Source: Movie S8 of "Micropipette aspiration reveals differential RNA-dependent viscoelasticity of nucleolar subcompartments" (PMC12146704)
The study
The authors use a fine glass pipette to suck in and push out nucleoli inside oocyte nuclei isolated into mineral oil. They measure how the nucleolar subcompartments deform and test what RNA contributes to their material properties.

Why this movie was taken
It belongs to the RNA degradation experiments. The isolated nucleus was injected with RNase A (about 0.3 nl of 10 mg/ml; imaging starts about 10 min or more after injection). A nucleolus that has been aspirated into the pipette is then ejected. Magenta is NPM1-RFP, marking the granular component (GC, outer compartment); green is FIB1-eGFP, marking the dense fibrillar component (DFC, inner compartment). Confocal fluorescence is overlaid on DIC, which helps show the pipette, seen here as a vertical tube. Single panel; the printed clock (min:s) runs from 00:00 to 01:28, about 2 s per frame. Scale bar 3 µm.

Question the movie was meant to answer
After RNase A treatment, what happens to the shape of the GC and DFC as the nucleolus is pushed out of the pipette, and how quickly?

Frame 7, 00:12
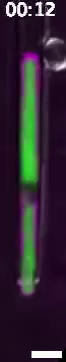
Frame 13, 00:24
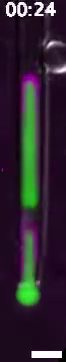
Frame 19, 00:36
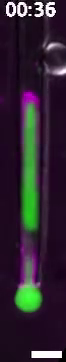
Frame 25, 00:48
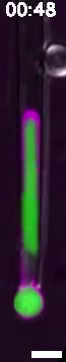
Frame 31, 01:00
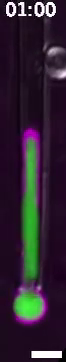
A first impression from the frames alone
DFC and GC both abandon the pipette's shape within seconds of release after RNase A. Seen: the bore-wide DFC finger at 00:12 is a nearly round bead by 00:20 and stays round as it is fed. The GC stalk, clear of the mouth at 01:22, is a low mound within about 4–6 s. Known from the study's companion movies: untreated GC takes about a minute or more and untreated DFC still protrudes after ten minutes. Inference: intact RNA provides much of the flow resistance, especially in the DFC. Continued delivery limits the DFC rounding rate, so the true time may be shorter, and elastic recoil could contribute to the first bead. Repeated rounding during feeding favours liquid behaviour.

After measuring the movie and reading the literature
RNase-treated nucleolar core beads up on ejection
In the one filmed case, the inner part of an RNase-treated frog-egg nucleolus forms a round bead as it leaves a glass pipette instead of staying a rod, which the source paper already reports, while the claim that the outer part also rounds unusually fast does not survive a matched comparison.

Missing tests come first. There is one treated ejection movie, one untreated DFC ejection and one untreated GC ejection. I found no buffer or inactive-RNase control, and sizes and pressures were not matched. The GC comparison, when run fairly, came out against the claim.

The DFC observation holds in 1 of 1 treated nucleoli. In 18 of 18 frames from 00:14 to 00:48 its free outline fits a circle to within 1.6-2.8% of the radius, while the radius doubles. It is round from the first fittable frame; the apparent eight-second rounding is the geometry of a cut-off cap. A focus change blurs the exit time. After about 00:58 the fit worsens to 4-10% and the bead is flattened or notched.

The same fit separates the untreated DFC. In S4 the residual is 5-8% at first, 12-14% by 40-80 s and 18-40% later, as it bends into a rope. It is fed more slowly, which should favour rounding. It still protrudes after ten minutes. Early aspect ratio alone does not separate the two.

The GC half fails as a treatment effect. Measured by one rule, the S8 stalk's length/width runs 1.25, 1.0, 0.45, 0.86: it rises again as the bent stalk returns to the mouth. Untreated S3 covers a comparable change in 6-20 s, and untreated GC viscosity spans about two orders of magnitude with isolation age.

The cause is inferred, not seen. The paper's fusion data (24 untreated, 34 treated DFCs) and aspiration data support RNA-dependent DFC mechanics. But 'flow resistance' is the wrong wording: fitted viscosity rises after RNase, from 210-250 to about 1000 Pa s, and the authors credit mainly interfacial tension. Even that is incomplete: one of four treated tension values lies in the untreated GC range, some treated DFCs keep solid-like aspiration, and the authors say the numbers do not fully reconcile. Glycerol vehicle effects remain open.

The paper states the DFC result and shows this movie as Fig. 4G. The nearest other opened paper, Riback et al., supplies the entangled-rRNA idea. What remains is small: circle-fit numbers, and a tentative inference from one nucleolus that a bead fed at about 0.4 um/s fits the fusion estimate better than the aspiration one, if the flow is Newtonian and the interface is the same. The finding is real for the DFC and already reported.

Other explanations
1. Elastic recoil or die swell alone (<10%): against, circular outline is held for 34 s while R doubles and untreated DFC ropes. Could contribute at first exit.
2. Different size, pressure or isolation age from S4 rather than RNase (about 10%): untreated DFC viscosity itself spans about tenfold in Fig. S7D. Feed in S4 was slower, which should favour rounding, yet it roped; n = 1 each.
3. Injection vehicle (50% glycerol/Tris) rather than RNA loss (about 10%): no such control in the text, figures or supplement pages read; not excluded.
4. GC stalk rounds by ordinary untreated fluidity, bending and contact with the mouth (about 85%). By the same rule, S3 passes from 1.22 (32-38 s) to 0.89 (44 s) and 0.63 (52 s), so 6-20 s for a change S8 makes in 6 s with a similar or thinner stalk. Untreated GC viscosity ranges from about 2 to several hundred Pa s with isolation age.
5. Focus/display artefact: affects onset only.

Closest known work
PMC12146704 (source, opened): the same DFC result from this same movie. What differs: it credits mainly interfacial tension, not viscosity, and does not discuss the GC stalk. PMC11089468 (Riback et al., passages opened): nascent rRNA as an entangled gel that fluidizes as it matures; no pipette ejection in passages read. PMC8514506 (abstract only): fusion of viscoelastic condensates. PMC6050040 (abstract only): ATP in Xenopus nucleoli. Left as new: only circle-fit numbers and a tentative capillary-number bound.

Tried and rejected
Ellipse aspect ratio of the cut bead: rejected as a relaxation curve. GC stalk thresholds: strict colour mask failed on S8 frames 42-44; a looser mask worked, but my first S3-S8 comparison used different rules and gave about 3-fold faster in S8; with one rule for both it shrank to roughly 1-3 fold and S8 was non-monotonic, so I withdraw it. The S3 measure is also noisy (equal values at 32 and 38 s). S4's first bulb has aspect ratio 1.04-1.08 at frames 130-135, so aspect ratio alone does not separate conditions early; circle residual does. Frame differences found no exact repeats but a focus change.

